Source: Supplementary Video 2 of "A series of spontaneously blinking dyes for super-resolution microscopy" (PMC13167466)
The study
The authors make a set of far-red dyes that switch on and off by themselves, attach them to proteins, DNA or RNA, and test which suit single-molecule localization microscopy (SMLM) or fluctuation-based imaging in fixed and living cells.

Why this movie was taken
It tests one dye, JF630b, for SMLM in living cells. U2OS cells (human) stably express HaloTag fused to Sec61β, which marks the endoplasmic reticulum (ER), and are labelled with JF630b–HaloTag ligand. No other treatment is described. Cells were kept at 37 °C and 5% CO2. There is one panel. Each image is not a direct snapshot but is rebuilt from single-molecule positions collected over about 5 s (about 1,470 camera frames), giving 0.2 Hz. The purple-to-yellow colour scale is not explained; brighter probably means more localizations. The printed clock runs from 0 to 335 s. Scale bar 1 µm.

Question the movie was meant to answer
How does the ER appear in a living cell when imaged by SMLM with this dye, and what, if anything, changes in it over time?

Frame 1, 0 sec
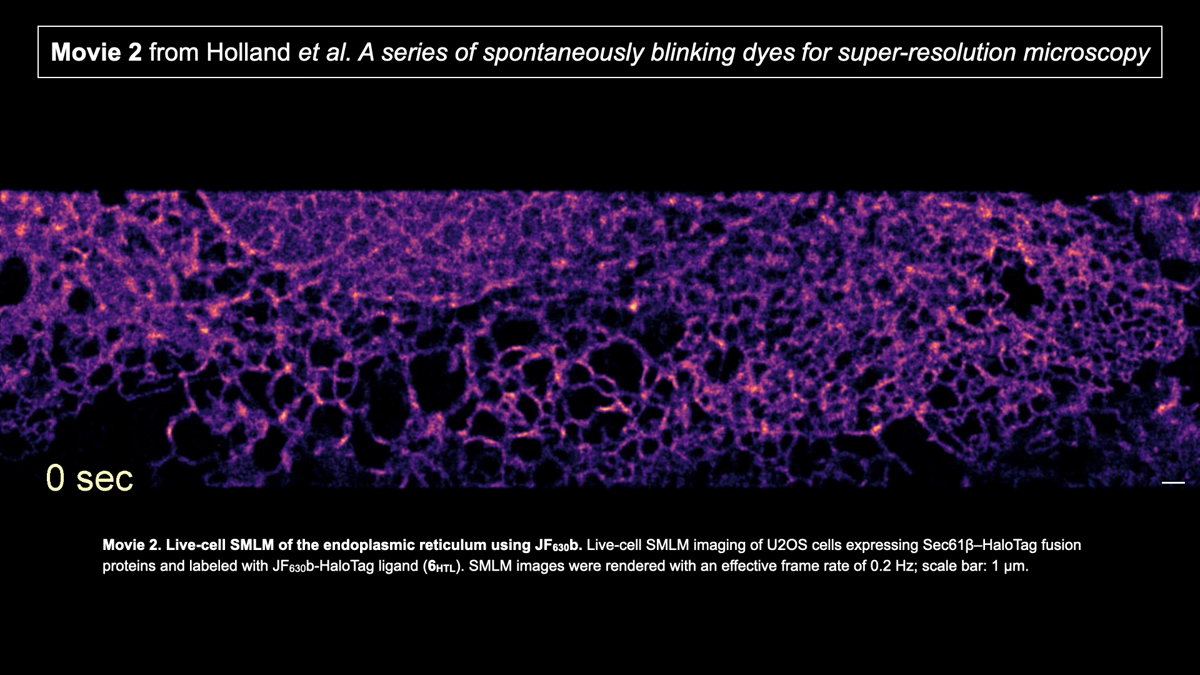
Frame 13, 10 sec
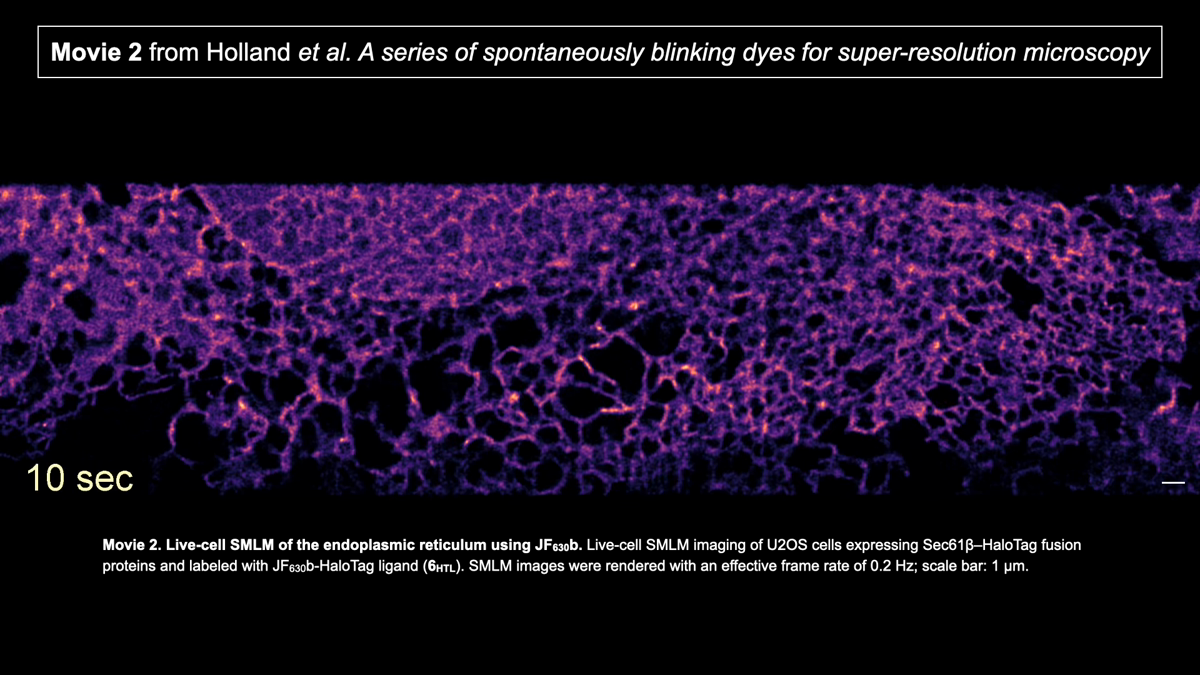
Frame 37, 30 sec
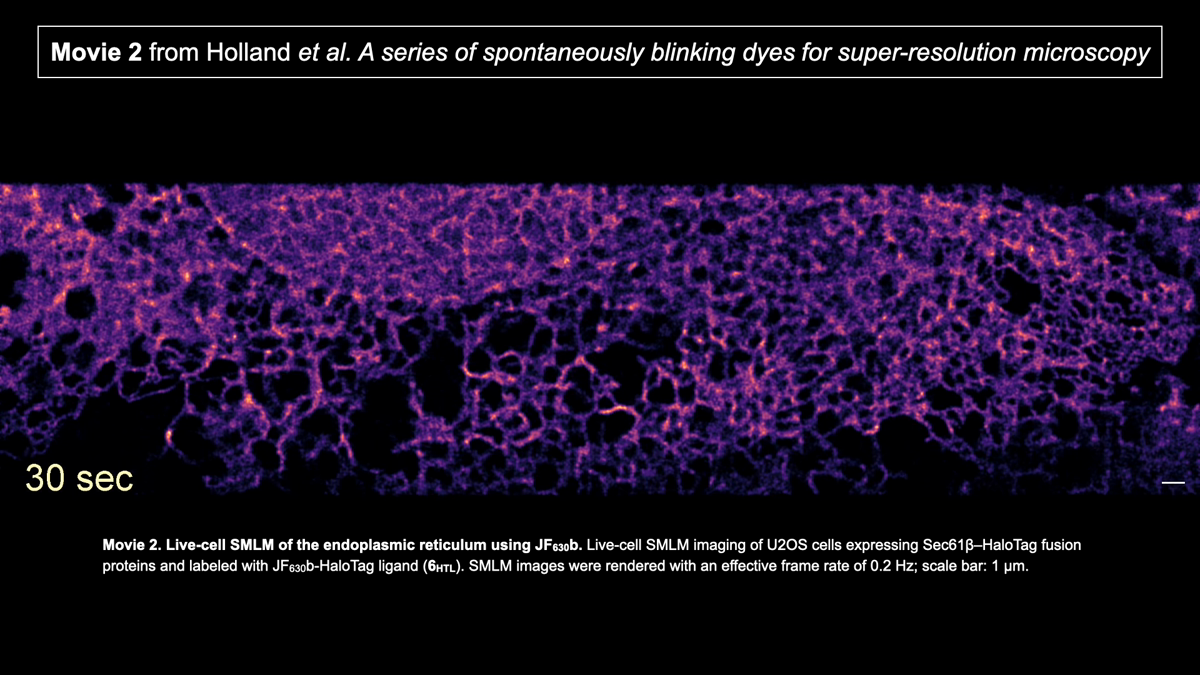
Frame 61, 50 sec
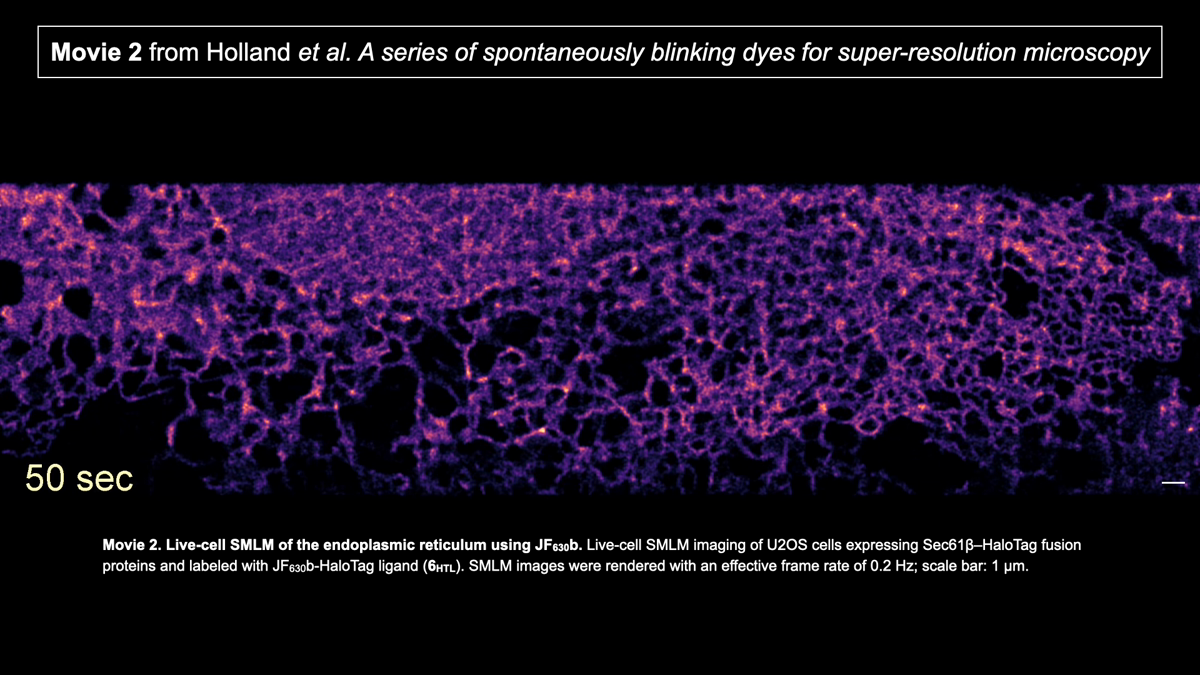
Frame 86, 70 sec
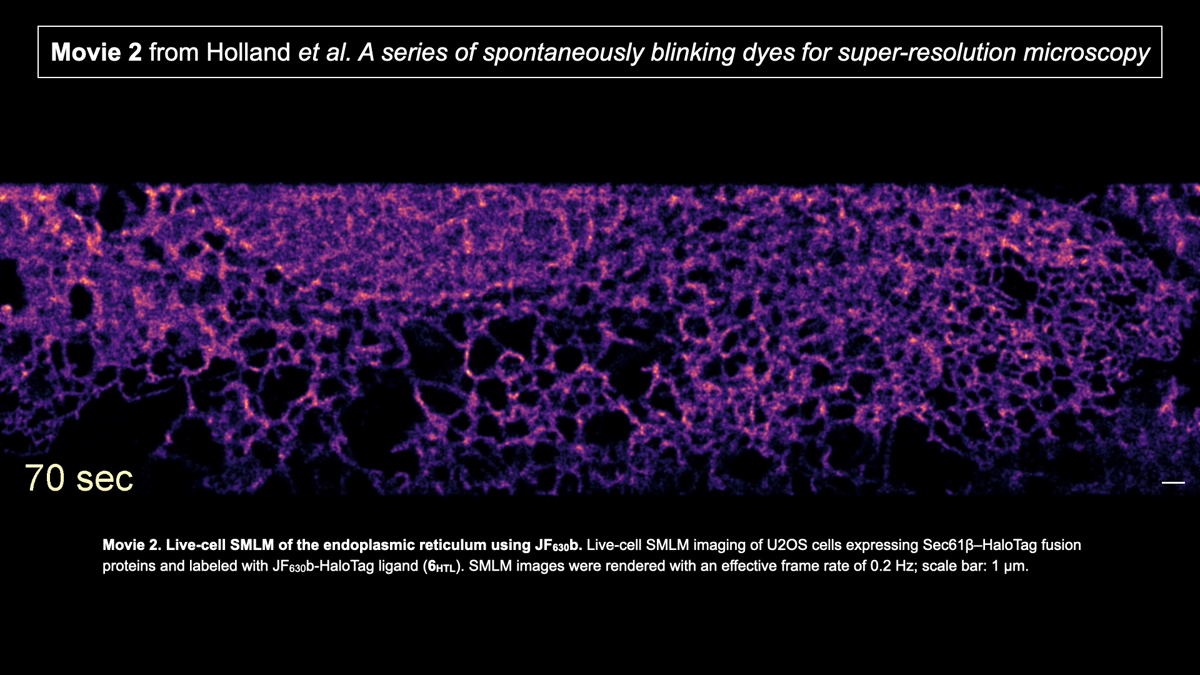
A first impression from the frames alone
A dense ER node stays at one point while the tubules reaching it are lost and redrawn. Seen: a compact, densely localized spot sits on the wall of a rounded loop at 0-55 s. It looks almost isolated at about 85 s, is linked to the upright tubule again by 105 s, recurs at 155-260 s, looks isolated again at 300 s and joins a new curved wall at 310-320 s. By eye it stays within about 1 µm of the same place. The notes treated these as separate events of detachment and enclosure; together they suggest a fixed point that tubules leave and find again. Inference: the node may be anchored, for example at a plasma-membrane contact, an adhesion or a stable microtubule end, with links that are sometimes too thin or mobile to be sampled. The frames do not show what anchors it.

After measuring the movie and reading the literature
An ER corner stays put while neighbours rearrange
In one cell, one corner of the endoplasmic reticulum stayed within about half a micrometre in all 68 images over five and a half minutes while the loops around it changed shape, but its tubule towards the central network only thinned and was never seen to break, and several other points in the same cell were just as still.

Does one point of the ER stay fixed while tubules leave and find it again? It stays roughly in place; the leaving, on the side of the central network, is not shown. What holds it cannot be tested: there is no second marker, no other live-ER movie in the paper (a check and captions), and this is one point in one cell.

The movie contains 68 separate images, 5 s apart, with under 1 px of whole-field drift. At the corner of the large ER-free area a local maximum can be followed in 68 of 68 images, within 0.52 µm of its median and with 0.21 µm rms spread; backward tracking gives the same path. That spread is close to the authors' 165-185 nm resolution. Meanwhile a round loop becomes a pulled-out strand, a pointed corner and a new round wall. The point is not strictly fixed: it drifts 0.48 µm by 250-295 s and about 0.8 µm back by 320 s.

It is slow, but not alone. The median spread of 255 other peaks is 0.38 µm, yet between 2 of 114 and 12 of 99 distinct tracks are stiller, depending on settings. It was also picked after the fact. A skeleton test found a branch point there in only 12% of images.

Two parts of the description fail. The isolated node at 85 s is mainly another patch, 0.83 µm away, with the tracked point dimmer in the same image. And the tubule to the central network thins after 75 s but is above mirrored control paths in 68 of 68 images; an earlier, contaminated control was less favourable, and 300 s relies on a faint detour. The same measure does find gaps in the lower wall, in 11 of 68 images. The point is not always dense: from 100 to 200 s it is about as bright as ordinary tubule.

The sharp corner suggests a restraint (inference), since a free tubule under tension should straighten. In 15 of 34 apex images no balancing south-west strand is detected, but in 19 it is, and a dim strand could be missed. I put tether and ordinary slow corner at equal odds.

The figures and supplements examined do not report it. Pinned ER nodes are already proposed and modelled (PMC11494354); this is one possible further example. Tracking all persistent points in raw localizations beside contact-site and microtubule markers would decide it.

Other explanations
1) Ordinary slow corner or junction (45%). For: other points as still or stiller, 2 of 114 up to 12 of 99; chosen after seeing the movie; wanders 0.5-0.8 µm. Against: apex kept in 15 images with no detected third arm.
2) Successive different spots (10% for the whole track; near certain for the 85 s event). For: separate patch at 65-90 s, lower mass at 200-215 s, another spot strongest in 11 of 68 images. Against: median step 2 px; forward and backward tracks identical, although both use the same continuity rule.
3) Under-sampled thin links giving apparent isolation (about 80% for the isolation seen by eye). For: link above mirrored control in 68 of 68 images. Against: a cheapest path can follow faint scatter; 300 s is a detour, so a short break there is not excluded.
4) Drift, repeated images, display scaling (under 5%): checks.
5) A vesicle or other organelle filling the void and shaping the wall. For: round dark loops at 0-55 and 305-325 s. Against: the loop shape changes completely between. No marker; untested.

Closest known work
NEAREST, opened in passages: PMC11494354, 'The ER as an active liquid network': states that the ER is pinned to cytoskeleton and organelles, cites plant work in which points of the network persist for minutes, and models semi-persistent pinned nodes. Same: slow nodes in a rearranging network. Differs: pinning is simulated there. What is left as new here is only one tracked example in one U2OS cell, with no identified pin.
PMC8355327 (opened): tubule dynamics in Vero and MRC5 cells; proposes contact sites and microtubule links as local restraints; tracks tubules, not nodes.
PMC5853952 (opened): plant ER persistency mapping with a threshold of seconds.
PMC10830423 (opened): VAPB contact hotspots in ER, most stable over 60-90 s; a tether protein rather than Sec61β.
PMC12727531 (opened): lunapark-marked, lysosome-associated junctions; passages read do not report node anchoring.
PMC5021524, PMC6739345 (abstracts only): lunapark affects junction number and stability.

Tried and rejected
Threshold-connectivity link score: dropped, because gaps between rendered localizations break even visible tubules. First link control: contaminated by ER at its edge (99th percentile 17; against that cutoff the central link passes in only 20 of 68 images), replaced by mirrored empty-area paths. Skeleton branch points: node matched in 12% of images against a sparse-junction median of 50%, unfavourable to the node as a resolved junction. Fixed-place occupancy: 0.96 at the node but 31% of sparse pixels score as high, so uninformative. Backward tracking confirmed the path but lowered the node's rank to as many as 12 of 99 stiller.

